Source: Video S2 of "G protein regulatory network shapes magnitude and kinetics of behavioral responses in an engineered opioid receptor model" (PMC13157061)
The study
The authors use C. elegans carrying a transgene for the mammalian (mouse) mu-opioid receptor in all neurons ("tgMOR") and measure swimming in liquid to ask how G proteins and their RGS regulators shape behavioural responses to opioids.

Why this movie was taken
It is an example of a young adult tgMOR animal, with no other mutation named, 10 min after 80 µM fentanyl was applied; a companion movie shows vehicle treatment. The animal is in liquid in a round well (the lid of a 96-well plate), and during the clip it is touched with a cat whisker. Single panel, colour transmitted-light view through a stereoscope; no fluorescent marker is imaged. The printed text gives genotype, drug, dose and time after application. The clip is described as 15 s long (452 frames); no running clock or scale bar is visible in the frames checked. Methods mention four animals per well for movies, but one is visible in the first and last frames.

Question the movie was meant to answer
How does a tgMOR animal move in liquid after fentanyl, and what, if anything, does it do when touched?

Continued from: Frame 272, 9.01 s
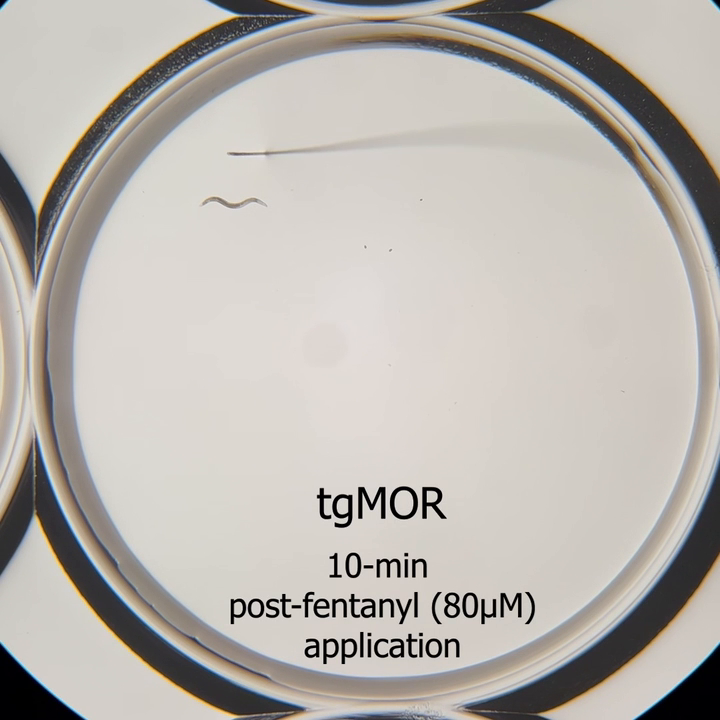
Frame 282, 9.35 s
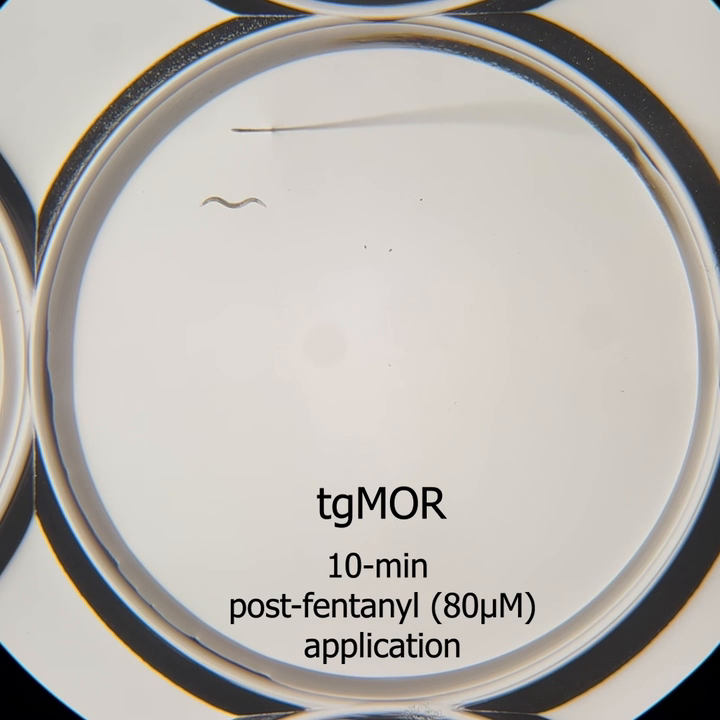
The worm's escape circuit has still produced no stroke about one second after the second probable contact and 0.7 s after release. The animal keeps its shallow wave and its place while the whisker withdraws to nearly a body length away. A prompt reversal or forward escape has now probably failed a second time, which makes the first failure harder to dismiss as chance.

The head, though, is slowly curling again. Its bend on the neck grows by about 5° in this third of a second, away from the whisker's side as before, while the tail and midbody stay put. With the whisker retreating and the body still, weak head muscle contraction is the likelier cause. The movement is small and slow, and since the head also swung both ways before any touch, it need not be a reply to contact. The site of suppression, sensory or motor, stays unresolved.

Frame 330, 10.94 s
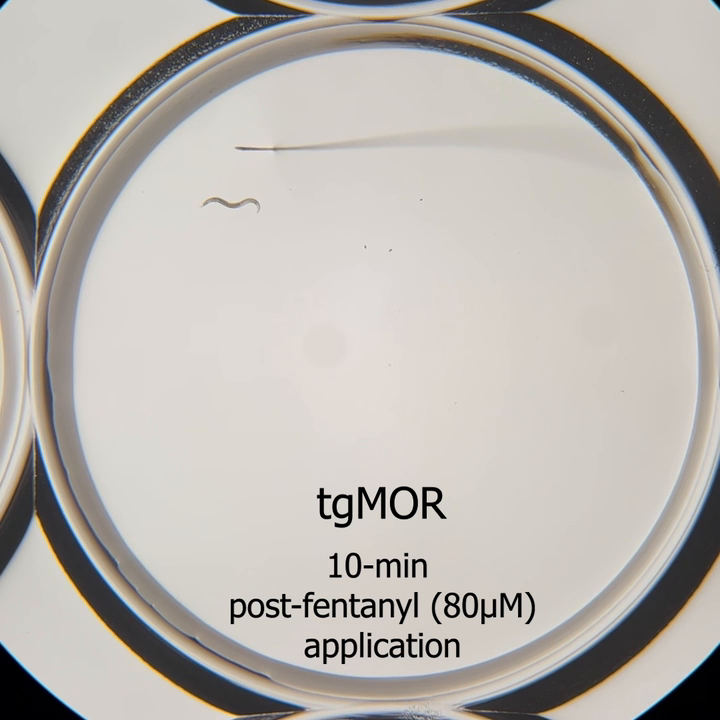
The worm's head contraction is strong again: the head bends steadily further toward the same side as before, from about 45° to 74° over this 1.6 s, tighter than the first hook, and it is still closing at 10.94 s. The midbody and tail keep their curves and the animal does not travel, so the bend again fails to become a swimming wave. The whisker stays clear throughout, making active muscle a better explanation than a push or recoil.

As after the first touch, the curl builds over more than two seconds from release. That repeat leaves a feeble, drawn-out touch response possible, which would mean some sensory signal gets through. But the head was already unbending and rebending slowly before any contact, so slow spontaneous activity explains all of these movements without a touch signal and is the simpler account. Either way, the nerve–muscle path in the head is probably not fully silenced; what is missing is alternation at swimming speed and spread along the body.

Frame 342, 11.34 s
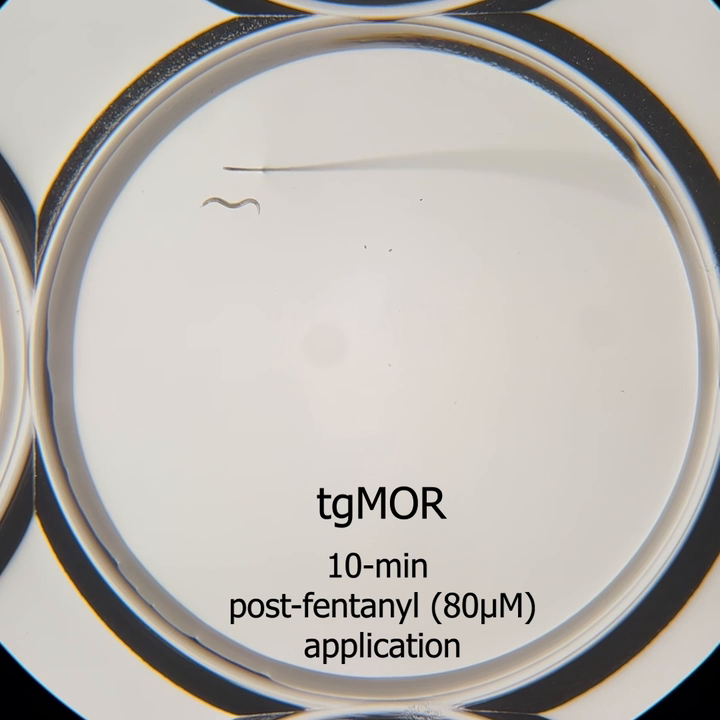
The worm's head contraction seems to be ending again. The hook reaches its tightest at about 11.1 s, then just begins to ease: the nose, which had curled back under the body, now points more straight out from it, while the midbody and tail hold their curves and the animal stays in place. The change is small, but it resembles the opening that began a little after 7 s. Both times the hook begins to open roughly two and a half seconds after the whisker's release, so the slow bend-and-relax sequence has now repeated.

That similar timing could fit a feeble touch-evoked response, but a slow spontaneous cycle of about four seconds would look the same. The whisker was also approaching during both openings, so pushed fluid may contribute, although the rest of the body does not shift. No bend toward the opposite side follows, so alternation is still missing. The whisker is now about a third of a body length away, without contact and without any avoidance by the worm.

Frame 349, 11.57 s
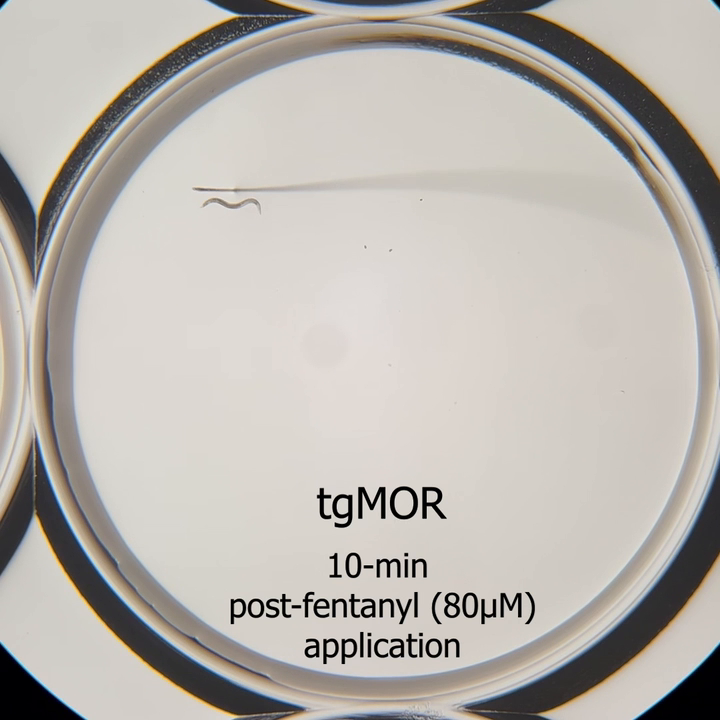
The worm's head contraction probably continues to ease. The nose swings very slightly further outward over this quarter second, while the midbody and tail hold their curves and the animal stays in place. The shift is near the limit of resolution, but it continues the opening noted at 11.34 s. Fluid pushed by the whisker is a less likely cause, because the nose moves opposite to the whisker's lengthwise advance and the rest of the body is hardly displaced. Fading muscle excitation with elastic return remains the simpler account.

The whisker now lies alongside almost the whole body, roughly a tenth of a body length from its nearest bends, without visible contact, and the worm shows no avoidance. If it closes further, it could press on both halves together, engaging anterior and posterior touch neurons with opposing reversal and forward commands. In other work, stimulating the posterior cells counters anterior-evoked reversals less readily than the reverse (PMC8827482), so a reversal would still be the likelier escape.

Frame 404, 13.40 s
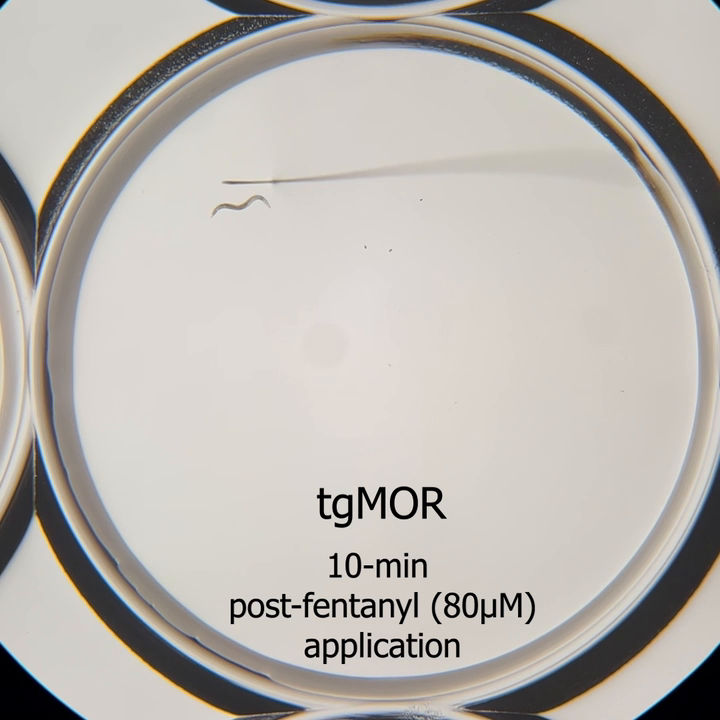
The worm's escape circuit still produces no stroke, even though this is the most thorough touch so far. The whisker comes across most of the body at about 11.7 s, largely lifts off near 12.1 s, crosses again at about 12.4–12.9 s and then draws away, possibly brushing the head bend once more near 13.3 s. The worm ends up about a tenth of a body length away, in the direction the whisker is drawn back. It also tilts, the tail half pushed along the sweep and the head end swinging the other way, then holds still once released. That is passive dragging and pivoting.

Both halves were probably touched, so opposing reversal and forward commands might compete. But anterior-evoked reversals are not easily cancelled in other work (PMC8827482), and the earlier touches, mainly to the anterior half, failed too, which makes suppressed output, or sensation lost at both ends, likelier.

The head hook is clearly more open than before the touch, about 56° against 72°, continuing its relaxation or simply pushed straighter. It has not re-formed in the short time since release.

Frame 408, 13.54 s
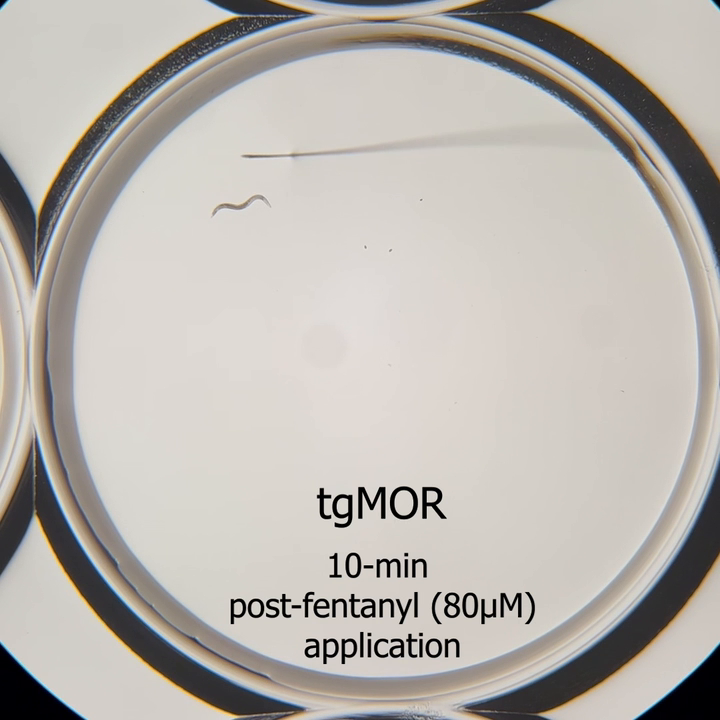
The worm's escape circuit remains without visible output: over this 0.14 s no bend deepens, switches sides or travels, and neither end curls. At least a quarter of a second has passed since the whisker last could have touched the body, and more than half a second since it lay firmly across it, so a prompt escape is becoming unlikely, though it is early to exclude one. After both earlier releases the head began to curl within about half a second, so its next movement will be telling.

The stillness is useful in one respect. The whisker withdraws quickly, from roughly a sixth to half a body length away, yet neither the body nor its ends are drawn along. Fluid moved by a nearby whisker therefore seems too weak to bend this animal noticeably, which makes it a less likely cause of the head movements at 7.5 and 11.3 s and favours changing muscle tension there. Whether fentanyl-driven Go signalling blocks the touch signal or the motor command remains open.

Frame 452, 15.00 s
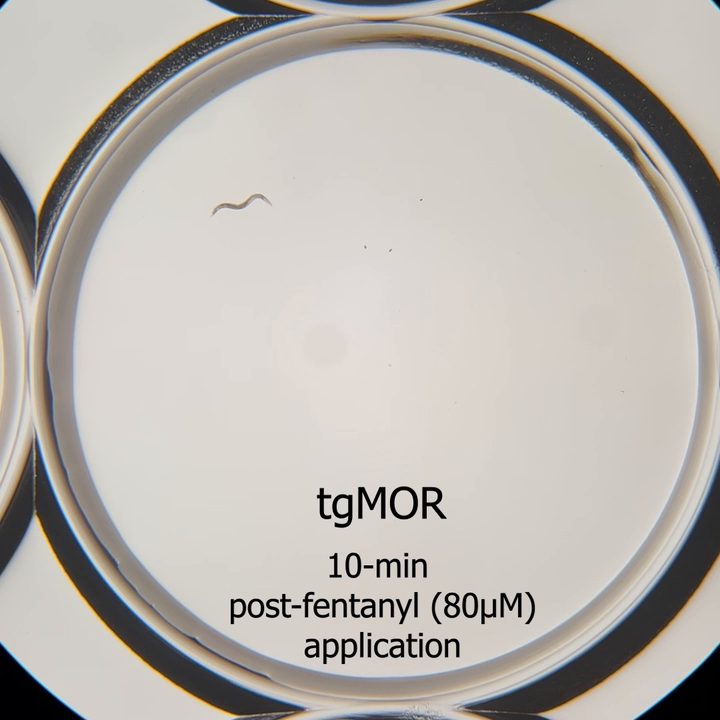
The worm's body stays quiet to the end, but its head does not. About 1.7 s after the third touch ended no swimming stroke has appeared, and the animal keeps its place and its wavy midbody and tail. Over the same time the head opens steadily, its bend falling from about 56° to 29° by 14.6 s, then reverses and bends back toward the same side to about 45° by 15 s. The whisker has left view by about 14 s and nothing else shifts, so the rebending is best explained by active head muscle.

After the earlier releases the head curled at once; this time it relaxed first, and turned only after more than a second. That difference, together with the two-way swing seen before any touch, weakens a fixed touch response and favours slow spontaneous head activity, although the different site of the third touch or habituation could alter a response.

Overall, repeated touch fails to restart swimming in an animal whose head muscles can still contract. That fits receptor-driven Go signalling strongly suppressing coordinated body output, though lost touch sensation remains possible, and attributing it to fentanyl rests on the vehicle comparison.

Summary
In an untreated worm, motor neurons alternate contraction and relaxation on the two sides of the body to drive swimming, and touch neurons trigger escape through command interneurons. In this tgMOR animal, fentanyl should activate Gi/o proteins and restrain transmitter release across the nervous system, although the frames show only behaviour. The worm never swims; its midbody and tail hold shallow S-like bends throughout. The head, recognisable by its pale pharyngeal region, is the exception. It unbends until about 2.2 s and bends back by 3.1 s before any contact, hooks from release at 4.7 s to about 7 s, eases by 8.1 s, hooks more tightly from about 8.7 to 11.1 s, opens from about 13.3 to 14.6 s, then bends again to the end. The whisker touches the worm in three episodes, at about 3.9–4.7, 8.3–8.65 and 11.7–13.1 s, with a possible last brush near 13.3 s. Each time the worm is shifted or pivoted, then stops when released, as expected of a passive body in water. No bend travels along the body. Some head muscle can therefore still contract while coordinated rhythm is missing.

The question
The movie answers the descriptive question clearly for this animal: ten minutes after fentanyl it does not swim, and touch produces no reversal, forward escape or swimming stroke. The frames from 0 to 3.16 s show the lack of swimming; those at 4.72–5.16, 8.75–9.35 and 13.40–15.00 s show the failed escapes. The vehicle companion is a sharp contrast: that tgMOR animal keeps making deep alternating bends, switching sides about every 0.4–0.5 s when swimming steadily, and goes on swimming after the whisker lifts away. Touch has no demonstrable effect here beyond pushing the animal. Head hooks followed the first two releases, but the head also moved both ways before any contact and relaxed before turning again after the third, so slow spontaneous activity is the simpler account. The movie cannot separate lost sensation from blocked motor output, and showing that fentanyl acts through the receptor still needs fentanyl-treated worms without tgMOR.

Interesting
First, the head bends and unbends slowly, over seconds, without recruiting the body. I am confident of the movement and that it is the head, and moderately confident that it is not evoked by touch: untouched tgMOR worms in a companion fentanyl movie also make slow bends over seconds. In other work the head has its own rhythm generator, which slows when uncoupled from the body (PMC5780042), so weaker suppression of head circuits is a reasonable guess. Longer recordings with and without touch, plus muscle calcium imaging, would test this.

Second, the worm keeps several shallow bends, even when pushed, rather than going straight or forming a C. This could reflect balanced muscle tone or a slack body resting in its last shape. The posture is clear; its cause is open. Levamisole, which activates muscle acetylcholine receptors directly, would test whether muscle still responds; body length and muscle calcium would assess tone.

Third, touch fails both on the anterior half and when most of the body is crossed, suggesting a block shared by both escape pathways. I hold this moderately, since contact sites are approximate and the tail half was never touched alone. In the companion movie, tgMOR worms carrying a goa-1 mutation keep swimming in the same dose of fentanyl, which supports Go as the brake. Calcium imaging of ALM, AVM and PLM, and optogenetic activation of command interneurons or motor neurons, could locate it.

